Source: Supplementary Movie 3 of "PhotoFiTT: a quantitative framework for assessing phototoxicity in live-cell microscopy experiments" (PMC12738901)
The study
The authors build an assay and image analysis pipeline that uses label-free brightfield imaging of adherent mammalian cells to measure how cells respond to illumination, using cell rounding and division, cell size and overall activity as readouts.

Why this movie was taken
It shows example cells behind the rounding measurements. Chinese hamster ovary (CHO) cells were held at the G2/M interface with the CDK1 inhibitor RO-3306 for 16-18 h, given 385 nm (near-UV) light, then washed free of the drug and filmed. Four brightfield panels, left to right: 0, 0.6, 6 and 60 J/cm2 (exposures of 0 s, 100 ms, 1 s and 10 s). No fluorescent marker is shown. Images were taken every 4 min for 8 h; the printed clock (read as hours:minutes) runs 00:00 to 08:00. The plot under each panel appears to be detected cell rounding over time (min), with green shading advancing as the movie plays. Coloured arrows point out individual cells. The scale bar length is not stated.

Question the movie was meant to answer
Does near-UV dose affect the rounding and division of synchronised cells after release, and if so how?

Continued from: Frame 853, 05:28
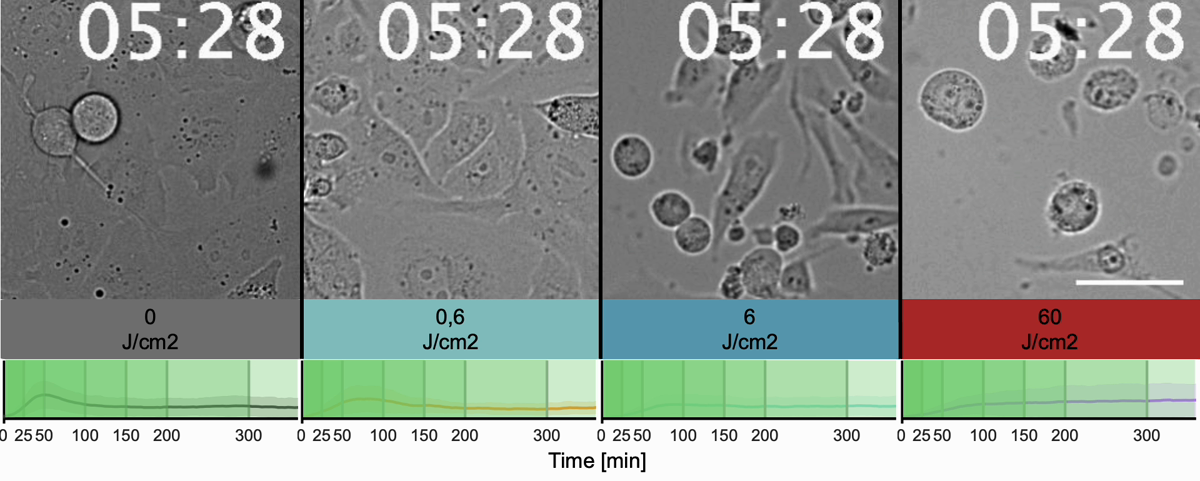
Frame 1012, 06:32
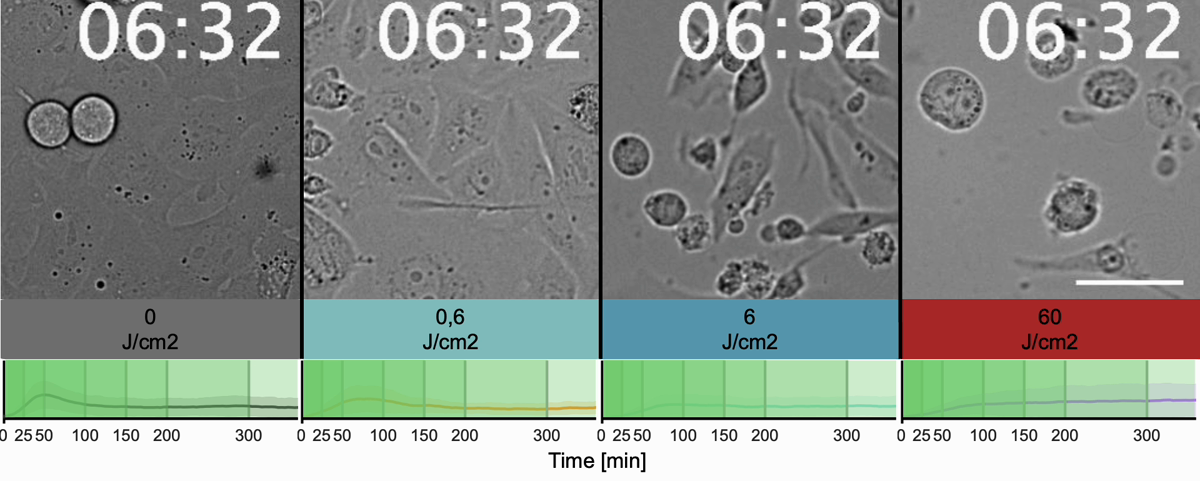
The two late-rounding unirradiated cells remain uncleaved. The first has been a smooth sphere for nearly two hours, while its neighbour took about an hour to draw in most of its tethers and become spherical by 368-380 min. Both may be stalled in mitosis, but the neighbour's slow release, far slower than the early wave, makes detachment or stress a serious alternative for it. Their side-by-side spheres should not be mistaken for daughters.

At 6 J/cm2, two smooth, rounded cells become mottled or multilobed by 348 min. Such rapid surface breakup suggests cortical blebbing in apoptosis, though chromosomes are not visible. Another spread cell contracts into a tailed ovoid, while flat neighbours persist, so fates still differ.

At 0.6 J/cm2, a tapered cell that has been densely granular for hours pulls in its tail from about 340 min, a slow detachment or dying rather than a mitotic entry. The neighbouring flat cells stay spread and reshape their borders. At 60 J/cm2 the cells barely change and none divides; the ovoid with two nuclei still shows them. Such stillness fits widespread death, with remnants drifting passively.

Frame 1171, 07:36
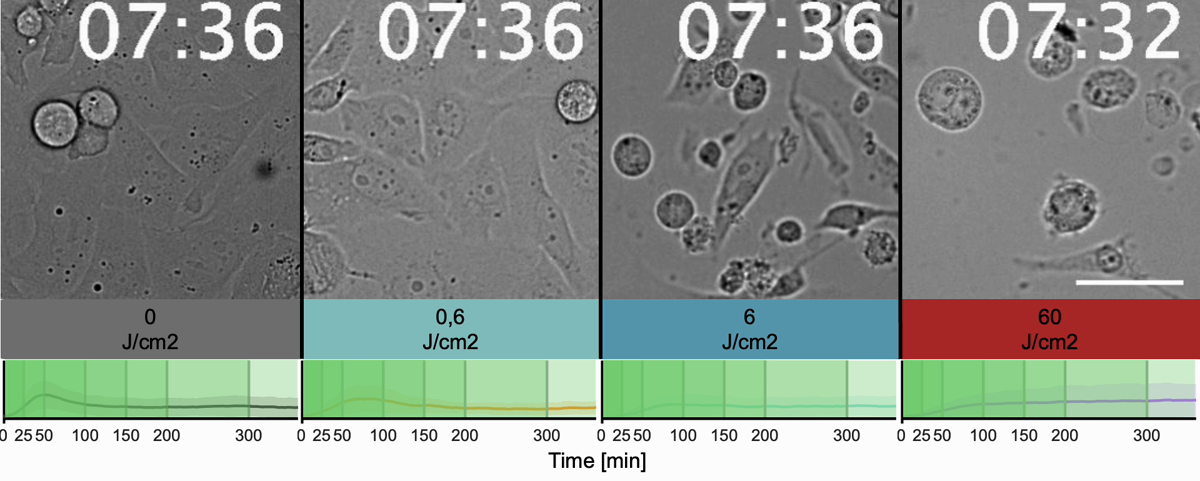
The first unirradiated late rounder now completes mitosis. Of the two touching spheres, the one that rounded at about 260 min is still whole at 424 min, elongates at 428 min and is two bodies by 432-436 min. One product flattens by 456 min while the other stays rounder. Anaphase must therefore have begun and CDK1 activity fallen after some 160 min of rounding, so this was a long mitotic delay, probably held by the spindle checkpoint, that still ended in a two-way cleavage without any light dose. Its neighbour, which released its tethers slowly, remains uncleaved and could be arrested or not mitotic. Another unirradiated cell, thickening at 408-412 min, separates into at least two bodies by 440 min, probably a division at the normal pace.

At 0.6 J/cm2, two of the granular cells that were compact from the start flatten or elongate again, so granularity was a poor sign of death in them; the tapered granular cell has become a sphere and stays so. Flat cells keep visible nucleoli, and a dense process between them draws back, as motile interphase cells would do.

At 6 J/cm2 rounded cells mostly persist without cleaving beside spread survivors. At 60 J/cm2 nothing recovers, consistent with irreversible injury.

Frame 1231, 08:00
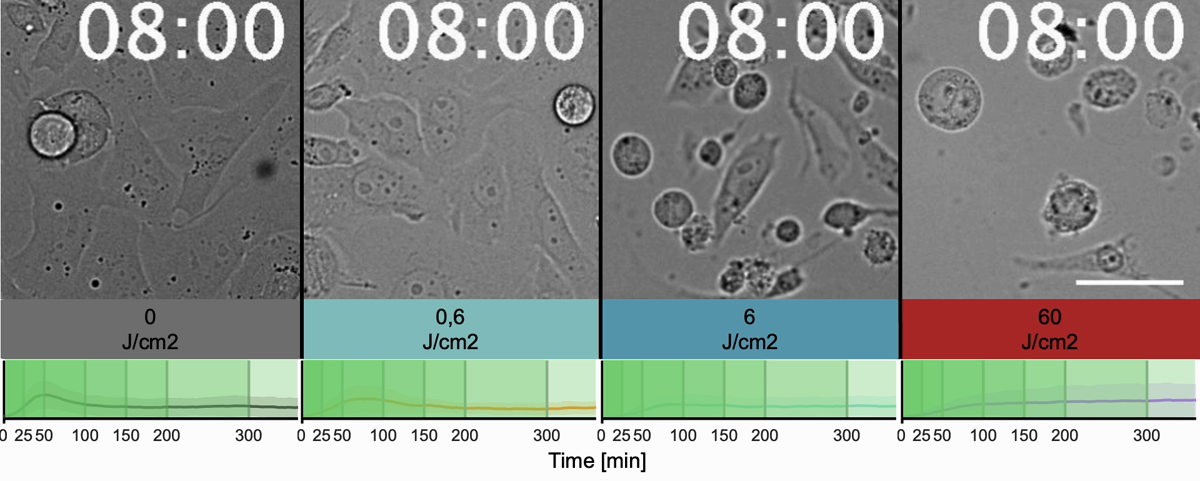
The late unirradiated division finishes with both daughters regaining adhesion. The rounder one, still thick at 456 min, spreads progressively until both lie as flattened wedges around the remaining sphere, supporting successful mitotic exit. That sphere is the neighbour that began contracting at about 308 min; it is still uncleaved nearly three hours later, so lasting arrest or non-mitotic rounding remains possible even without light.

At 0.6 J/cm2, flat cells keep nucleoli and shift their edges, as motile interphase cells would, while one granular cell stays round. At 6 J/cm2, a tailed cell thickens into an ovoid, and a ragged body moves to the tip of a spread survivor and is gone by 480 min; it probably detached, though engulfment is possible. At 60 J/cm2 nothing recovers, and the large ovoid still contains two nuclear outlines.

Overall, these examples suggest graded injury: mostly prompt division without light, slower and sometimes abnormal division at 0.6, prolonged rounding with chaotic cleavage or none and mixed survival at 6, and irreversible contraction at 60 J/cm2. Rounding alone therefore cannot distinguish mitosis from injury; cleavage, respreading and the fate of the nucleus do.

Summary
RO-3306 washout should let CDK1 reactivate, so G2-held CHO cells round up, divide and respread as cyclin B is degraded. Nearly all cells began flat. Without light, three followed cells rounded from about 12 min and were paired daughters by 56 min. The population trace peaked near 50 min and fell as cells flattened. A straggler rounded at about 260 min, divided only at 428–436 min, and its daughters had spread by 480 min.

At 0.6 J/cm2 contraction began almost as early but was slower, and the trace peaked later and lower. Two cells divided in two, at 44–48 and 60 min. One broke into several bodies at 68 min, and one cleaved into three at 96–104 min; two of those three lobes merged by 120 min, leaving two flat cells.

At 6 J/cm2 cells contracted around tails and processes beaded by 112 min. Three long-rounded cells cleaved chaotically between about 140 and 188 min; some products spread, others died. Other cells never cleaved, and some stayed spread to 480 min.

At 60 J/cm2 cells shrank over hours into ovoids and spheres, several turned granular or pale, and none divided or recovered. One ovoid kept two nuclei with nucleoli throughout. Oxidative damage to membranes, adhesions and DNA is a probable cause, but was not measured.

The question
Partly answered: dose clearly changes cell behaviour, but the mechanism stays open. Without light, rounding was mostly prompt and transient. At 0.6 J/cm2 division was slower, often successful and sometimes abnormal (01:08, 02:04 and 02:56). At 6 J/cm2 the trace rose late to about half the unirradiated peak; followed cells rounded for long periods, then cleaved abnormally or not at all (02:56 to 04:00). At 60 J/cm2 slow rounding persisted without cleavage, and the trace never fell (02:56, 05:28, 08:00).

Rounding at 60 J/cm2 therefore probably reports injury rather than mitosis, whereas at 6 J/cm2 it mixes delayed, faulty mitosis with injury. The movie cannot separate checkpoint delay from direct damage, because chromosomes and CDK1 are invisible. It shows few example cells per dose, and after 200 min the 6 J/cm2 trace runs level with the unirradiated one although many of its cells here are round.

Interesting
1. The three-way division at 0.6 J/cm2 left only two cells, because two lobes merged 16–24 min after cleaving. I am fairly sure of the cleavage and merger, but not that light caused them or that the merged cell is binucleate. Mitotic delay is known to separate centrioles (PMC5474744). Test: image labelled centrin and histone across doses, with and without RO-3306, and count spindle poles and nuclei.

2. At 60 J/cm2 one spread cell raises a pale bubble at about 52 min while its nucleus shrinks, then hardly changes to 08:00 while neighbours pull into spheres. Sudden membrane failure may have killed it before its cortex could contract. The sequence is clear; the cause is a guess. Test: viability dye, ATP sensor and labelled actin, with a ROS scavenger.

3. At 6 J/cm2 cells cleaved chaotically after roughly 75 min or more of rounding, yet an unirradiated straggler rounded for some 160 min and split cleanly in two. Long delay alone may therefore not explain the chaos; damage to the spindle or chromosomes could. One straggler is thin evidence. Test: hold unirradiated cells in mitosis for matched times, and compare their spindles and cleavage with those of irradiated cells.

